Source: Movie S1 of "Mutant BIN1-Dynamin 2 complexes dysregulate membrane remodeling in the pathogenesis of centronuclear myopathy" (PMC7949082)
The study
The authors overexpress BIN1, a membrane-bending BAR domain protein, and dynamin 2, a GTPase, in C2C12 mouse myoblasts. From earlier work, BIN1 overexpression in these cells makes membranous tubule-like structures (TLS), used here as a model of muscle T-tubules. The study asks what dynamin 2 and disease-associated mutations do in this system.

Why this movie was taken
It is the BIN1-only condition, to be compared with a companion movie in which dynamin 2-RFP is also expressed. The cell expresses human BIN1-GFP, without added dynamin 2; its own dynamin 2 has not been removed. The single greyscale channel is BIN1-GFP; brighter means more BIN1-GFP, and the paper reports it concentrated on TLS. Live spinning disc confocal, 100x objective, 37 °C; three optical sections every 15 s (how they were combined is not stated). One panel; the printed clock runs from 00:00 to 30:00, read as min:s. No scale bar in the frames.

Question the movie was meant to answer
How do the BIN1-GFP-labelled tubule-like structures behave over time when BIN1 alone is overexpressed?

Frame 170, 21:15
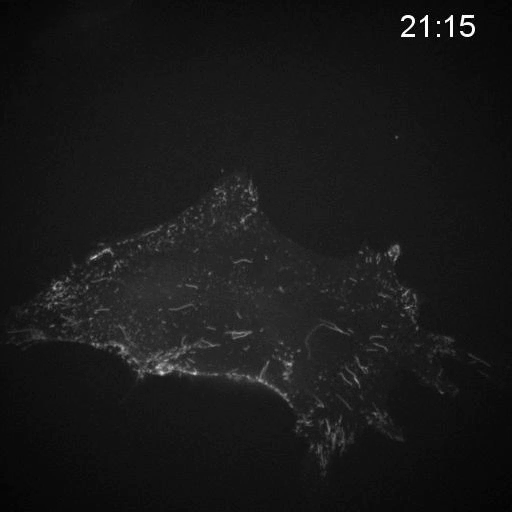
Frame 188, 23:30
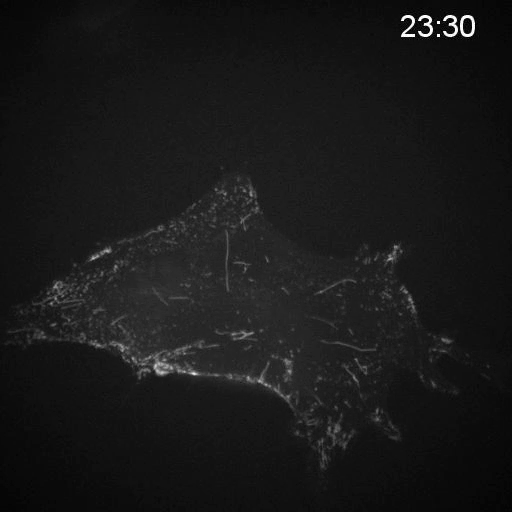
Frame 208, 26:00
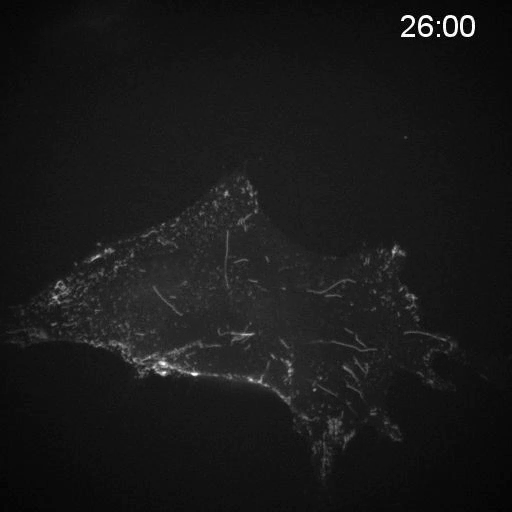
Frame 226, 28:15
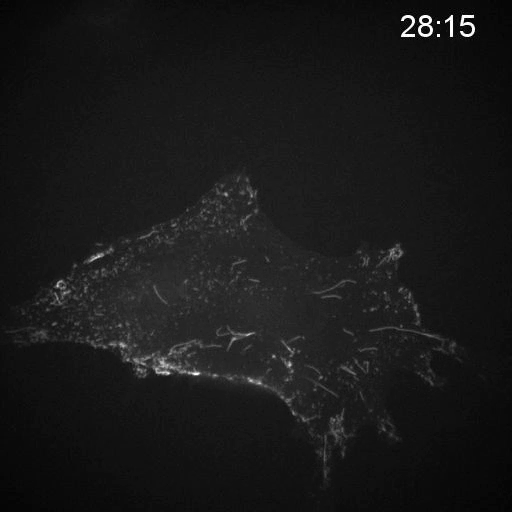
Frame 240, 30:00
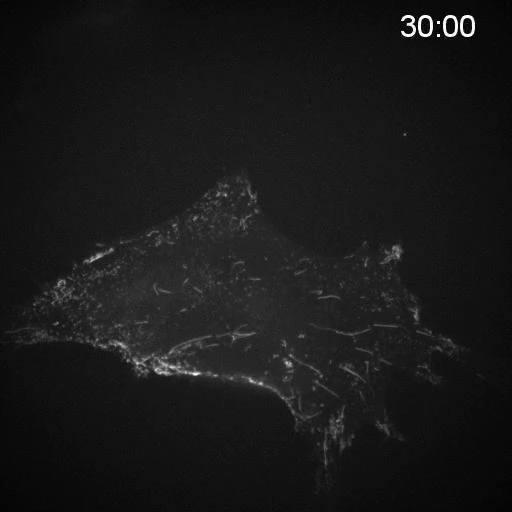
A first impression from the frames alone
Shortening stops near the boundary of an older segment, as if the tubule keeps a protected core. Seen: a wavy tubule of moderate length at 24:45-25:30 extends inward by 26:30-27:15. By 28:15 it has lost the newly added, fainter stretch and is back near its earlier length and shape. The tubule then shortens further and fades, so any protection is temporary. Inference: older membrane may carry a denser or more mature BIN1 lattice that resists loss, while freshly drawn membrane is thinly coated and labile. This would resemble a rescue site. It goes beyond simple tip-driven retraction because it predicts where loss pauses.

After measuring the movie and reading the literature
Shrinking membrane tube shows no protected core
A BIN1-coated membrane tube in a muscle precursor cell grew in two stages and then shrank, and tracking every 15 seconds shows no pause where its older part began, although a small bright piece was left behind there.

The finding is that a wavy BIN1-GFP tubule, after a late extension, lost only the new fainter membrane and stopped at the old length, as if an older core were protected. The decisive tests (membrane dye, segment-age label, faster imaging) cannot be run on this file, and the event is one tubule.

The growth history is right. The tubule grew in from its outer end, stalled with its tip about 40 px from that end at 23:00-25:45, and extended to about 85 px by 27:15. By 28:15 it was near the earlier length. Drift is negligible and frames are only duplicated in pairs.

The stop is not there. From 27:30, in 15 s steps, the tip is at 84, 78, 66, 45, 28 and 17 px; a half-maximum criterion agrees. Slowing comes only at 16-18 px, inside membrane that should be protected. With such steps, a frame near any chosen length is expected (inference).

The loss was not necessarily smooth. At 28:30 a gap opened in a dim neck at 30-34 px, and a small bright piece stayed at the old boundary. The tube may have broken there. A spot lay near that point before the tip arrived, but it was detected only at the lowest threshold in two earlier frames and the chance test is weak, so whether the piece is that spot or a remnant is open. Either way, the old membrane on the outer side kept shrinking in the next step, which is not what a protected core predicts.

The new stretch was at most 10-15% dimmer than the old outer part at full extension, and the dimmest segment was old. It dimmed strongly only while being lost; coat thinning and movement out of the sections cannot be separated.

Only two tubules had a clear stall followed by extension. Neither held at the old stall point; the second broke near it. A neighbour did lose a dim end first, then collapsed, but without a growth stall there. By position and timing it is the tubule in the paper's Figure 1C, so such a sequence is in print, uncommented. Movie S2 is too static: 0 of 5 crude traces showed a cycle.

The paper reports growth and shrinkage speeds; I read nothing there on protected cores. Opened passages on BIN1 lattices, rings and T-tubule capture do not report age-dependent retraction.

Conclusion: an ordinary, sparsely sampled retraction, perhaps with a break. A pause under about 10 s is not excluded.

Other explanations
1. Older, denser lattice resists loss (about 5%). For: the youngest membrane goes first, as in any tip-driven loss; a small piece is retained at the boundary. In T4 a dim end went first, with the tip at 49, 47 and 45 px at 27:30-28:00 and collapse by 28:15. Against: T4 had no growth stall at that step, and 0 of 2 tubules with a clear stall and later extension (T1, T5) held at the former stall point. T5 is a break rather than a retraction, so the direct count is 0 of 1.

2. Distal stretch left the optical sections (about 10% as a contributor). For: taper and fading at 27:45-28:00. Against: uniform brightness while extended. Untested; needs a z-stack or membrane dye.

3. A spot anchors the tip (about 10%). For: growth stalled there for nearly 3 min and the tube kinks there. Against: no hold in retraction, n = 1, weak chance test and intermittent detection.

4. Break near an old stall point (about 20% for T1). For: T1 gap at 30-34 px beside the stall at 38-48 px; T5 gap at roughly 32-44 px from 29:00 near its 35-47 px stall. That is 2 of 2, found after looking and not tested against chance.

5. Two overlapping tubules imitating a core. Likely for the curved tubule at 19:45-22:00; no second strand seen in T1.

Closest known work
Nearest: PMC7949082 (source, opened). Same: growth and shrinkage in this cell, and a neighbouring tubule losing a faint distal part first. Left as new: nothing established; only an untested hint (2 tubules) of breaking near a former stall point.

PMC10281672 (passages opened): Bin1-GFP rings and tubules in myotubes at 64 nm/s; bright Cav3 spots precede tubules; recombinant Bin1 assemblies persist for minutes. Differs: those mark origins, not a point on the path.

PMC4614383 (passages opened): cooperative, packed amphiphysin/BIN1 lattice in vitro. Makes the first reader's mechanism plausible; no age-dependent retraction in the passages read.

PMC5576516 (passages opened): BAR scaffolds and friction-driven scission of pulled tubes. Relevant to a break at a neck; not BIN1 retraction.

PMC7381618 (passages opened): early zebrafish T-tubules are dynamic and stabilised by sarcomere/SR contact, an outside anchor.

PMC9181712 (passages opened): review; dynamin 2 stabilises these tubules.

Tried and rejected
Kymographs of T1 and four other late tubules, and six early or curved ones plus whole-movie lines. Only T1 and T5 had a clear growth stall followed by a large extension. T2 retracted, then slowed near its outer end. T3 lost its last 8-10 px and lingered at 35-38 px for about 75 s, without an earlier stall there. T4 lost a dim end first without a growth stall. T5 broke. Several early paths had overlapping tubules or no recorded growth and were not used. So pauses occur, but I found no repeatable link to age or brightness.

Spot as landmark: weakened by the chance test in a check. Drift, bleaching and repeated frames do not explain the event. Movie S2 traces were crude and too static to test the idea. My first version called the loss straight through the boundary; a check shows a gap at the neck, so that wording is withdrawn.

